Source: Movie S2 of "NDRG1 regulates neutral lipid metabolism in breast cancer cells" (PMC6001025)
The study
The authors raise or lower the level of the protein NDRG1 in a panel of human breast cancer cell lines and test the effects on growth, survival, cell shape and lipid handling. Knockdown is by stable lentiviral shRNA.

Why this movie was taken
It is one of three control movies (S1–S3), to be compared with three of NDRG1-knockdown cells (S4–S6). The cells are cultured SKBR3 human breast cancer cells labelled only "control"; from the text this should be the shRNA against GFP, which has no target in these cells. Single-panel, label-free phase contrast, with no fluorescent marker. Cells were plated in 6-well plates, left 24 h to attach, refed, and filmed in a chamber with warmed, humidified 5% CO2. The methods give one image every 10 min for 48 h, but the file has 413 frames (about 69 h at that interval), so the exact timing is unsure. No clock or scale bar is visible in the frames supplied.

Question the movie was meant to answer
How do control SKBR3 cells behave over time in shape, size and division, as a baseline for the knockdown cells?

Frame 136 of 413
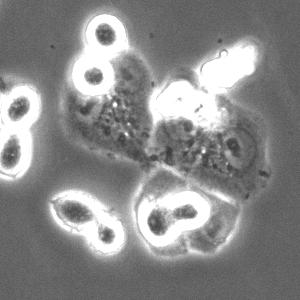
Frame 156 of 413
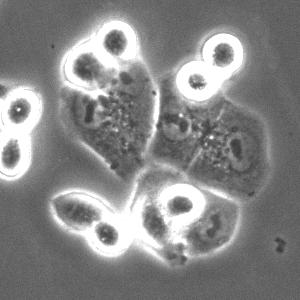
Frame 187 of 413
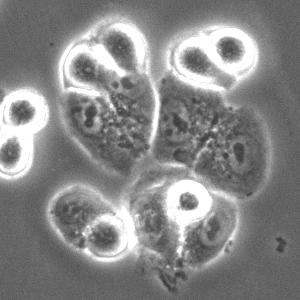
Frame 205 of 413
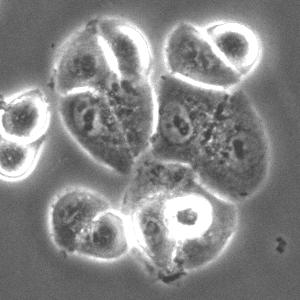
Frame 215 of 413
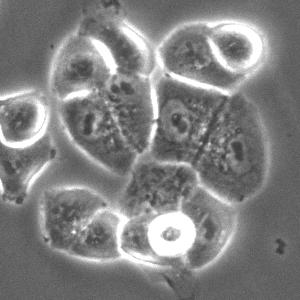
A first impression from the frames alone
Re-spreading may follow a shared clock for the field rather than time since each division. Seen: pairs that cleaved around frames 97, 122, 128-133 and 133 mostly stay refractile through the tiles at 142-165. Their first sisters then flatten around 212, 166, 199 and 202. The oldest pair (97) is the last to start, so time since birth does not predict spreading. Dark ruffles reappear on several unrelated margins at about 205-225. Later divisions (292, 339, 350) often recover within hours. Inference: something shared, such as medium, temperature, CO2, light dose or secreted matrix, may suppress and then release protrusion. Four pairs are few, and local access to plastic differs.

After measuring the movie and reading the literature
Slow daughter-cell flattening follows no proven shared clock
In one control movie of breast cancer cells, 7 of 8 daughters from four divisions flattened within about 25 frames of each other after staying round for a long time, but this apparent shared schedule rests on one of the four pairs and does not hold for all cells in that movie or in the two other control movies.

The test that would settle the cause, delay against neighbour contact, free plastic and chamber records, was not run; everything said here about cause is inference.

Adherent cells round up to divide, and their daughters normally flatten again. The first reader saw four pairs of SKBR3 daughters stay round for long and then flatten within one window, oldest pair last, and proposed a shared influence that held them back and released them.

The basic timings hold: 7 of these 8 daughters re-spread at frames 195-220, the eighth at 170, after births at about 97-135. But the window holds for only 7 of 12 first-wave daughters. A pair born at 48 has a sister flat in about 15 frames; a pair born at about 88 has one sister flattening at roughly 142-172 and another that stays round. The calendar fit also hangs on one pair: without the left pair, delays are tighter than spreading times (2.1 v 8.5 frames for second sisters).

S1 and S2 share stage jitter at zero lag, so they were almost certainly filmed together; S3 probably was too. The two S1 daughters born at 180 flattened partly within about 6 frames, while 7 of 8 S2 daughters stayed round. This evidence is weaker than it looks: they keep 0.7-0.8 of their halo by the S2 criterion, partly regrow it, and follow the first S2 release at 170. The S1 pair of 206-208 flattened inside the S2 window, so it fits either idea. S1 has no new pair at 136-165 to test the block. More telling, apparent S3 sisters born at about 131 spread at 188 and 260, and 3 of 4 S1 daughters of 304 were still refractile at 410, when one S2 daughter of 339 took 11 frames. Four sister pairs differ by 55 frames or more despite equal age and clock.

I conclude that a strict field clock is not supported in these 37 daughters. Cell-by-cell variation is the better account, at about 65%. Against it, births at 88-135 were slow in 6 of 6 cases over two fields, and births at 180-293 fast in 4 or 5 of 5 over three; S2-S3 non-dividing motion co-varied (r 0.72), though S1-S2 did not (0.03). A slow plate-wide influence remains possible.

The paper describes post-mitotic flattening in controls without delays. No other paper was opened; abstracts link re-spreading to adhesion and contractility, and none found describes a shared clock.

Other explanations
1. Strict field-wide block and release, as proposed: about 8%. For: 7 of 8 daughters of four S2 pairs cluster, S1 207 and S3 131a fall in or near the window. Against: the window holds for 7 of 12 first-wave daughters in S2; one S2 sister never released; S3 131b waits to 260; dependence on one pair.
2. Slow plate-wide change in spreading speed with local variation on top: about 20%. For: 6 of 6 slow births at 88-135 in two fields, 4 or 5 of 5 fast births at 180-293 in three; an S3 non-dividing cell contracts at about 110-160 and extends at 170; S2-S3 non-halo motion correlates (detrended r 0.72, rank 1 of 26 comparisons). Against: motion r 0.03 for S1-S2 and 0.32 for S1-S3; the measured area changes as cells round; eras were chosen after seeing the data; births at 14, 304 and 309 slow but 48 and 339 fast.
3. Focus or display artefact mimicking loss of halo: under 5%. Cells visibly enlarge and show nuclei as the halo goes, while neighbours stay refractile in the same frame.
4. Light dose: not separable from time. A steadily worsening effect does not fit the fast births at 180-293.

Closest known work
The only paper opened was the source, PMC6001025, which is thus the nearest opened paper: it reports repeated post-mitotic flattening and re-rounding in control cells. New here is only the timing of individual daughters and its spread. Seen as search abstracts only, not opened:
- PMC7614879: oncogenic Ras alters rounding and re-spreading dynamics and severs retraction fibres. Same: re-spreading dynamics vary with cell state. Differs: engineered Ras; no field-wide timing mentioned in the opening seen.
- PMC10104879: integrins reduce matrix adhesion and strengthen cell-cell adhesion in mitosis. Context only.
- PMC10165398: partial loss of substrate adhesion triggers interphase rounding. Context only.
- PMC10620154: light prolongs mitosis in fluorescence imaging; bears on light dose only.
No title or opening found in 6 searches describes a field-wide clock for daughter re-spreading; that is a limited search.

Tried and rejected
- Whole-field bright fraction as a shared signal: S2 falls at about 190-225, S1 and S3 do not follow.
- Global frame difference across fields: S4-S5 correlate at 0.97 through shared jitter; S1-S3 do not on this measure.
- Fixed halo fraction in S1: the 180 pair stays at 0.7-0.8, which counts against calling it re-spread; median halo strength was then used, with a mitotic control cell at 4.6 x background. This change of measure came after seeing the first result.
- Non-halo motion and dark-edge indices: no consistent shared peak at 205-225; dark-edge detrended r -0.51 (S1-S2), -0.49 (S2-S3), 0.15 (S1-S3); confounded by changing mask and without a separate positive control.
- Not done: repeat tracking, delay against neighbour contact or free area, blind scoring. The daughters of 88 and the S2 309/350 daughters overlap neighbours, so their times are approximate.
- Real time is uncertain: at 10 min per frame 48-115 frames is about 8-19 h; if 413 frames span 48 h, about 5.6-13 h.

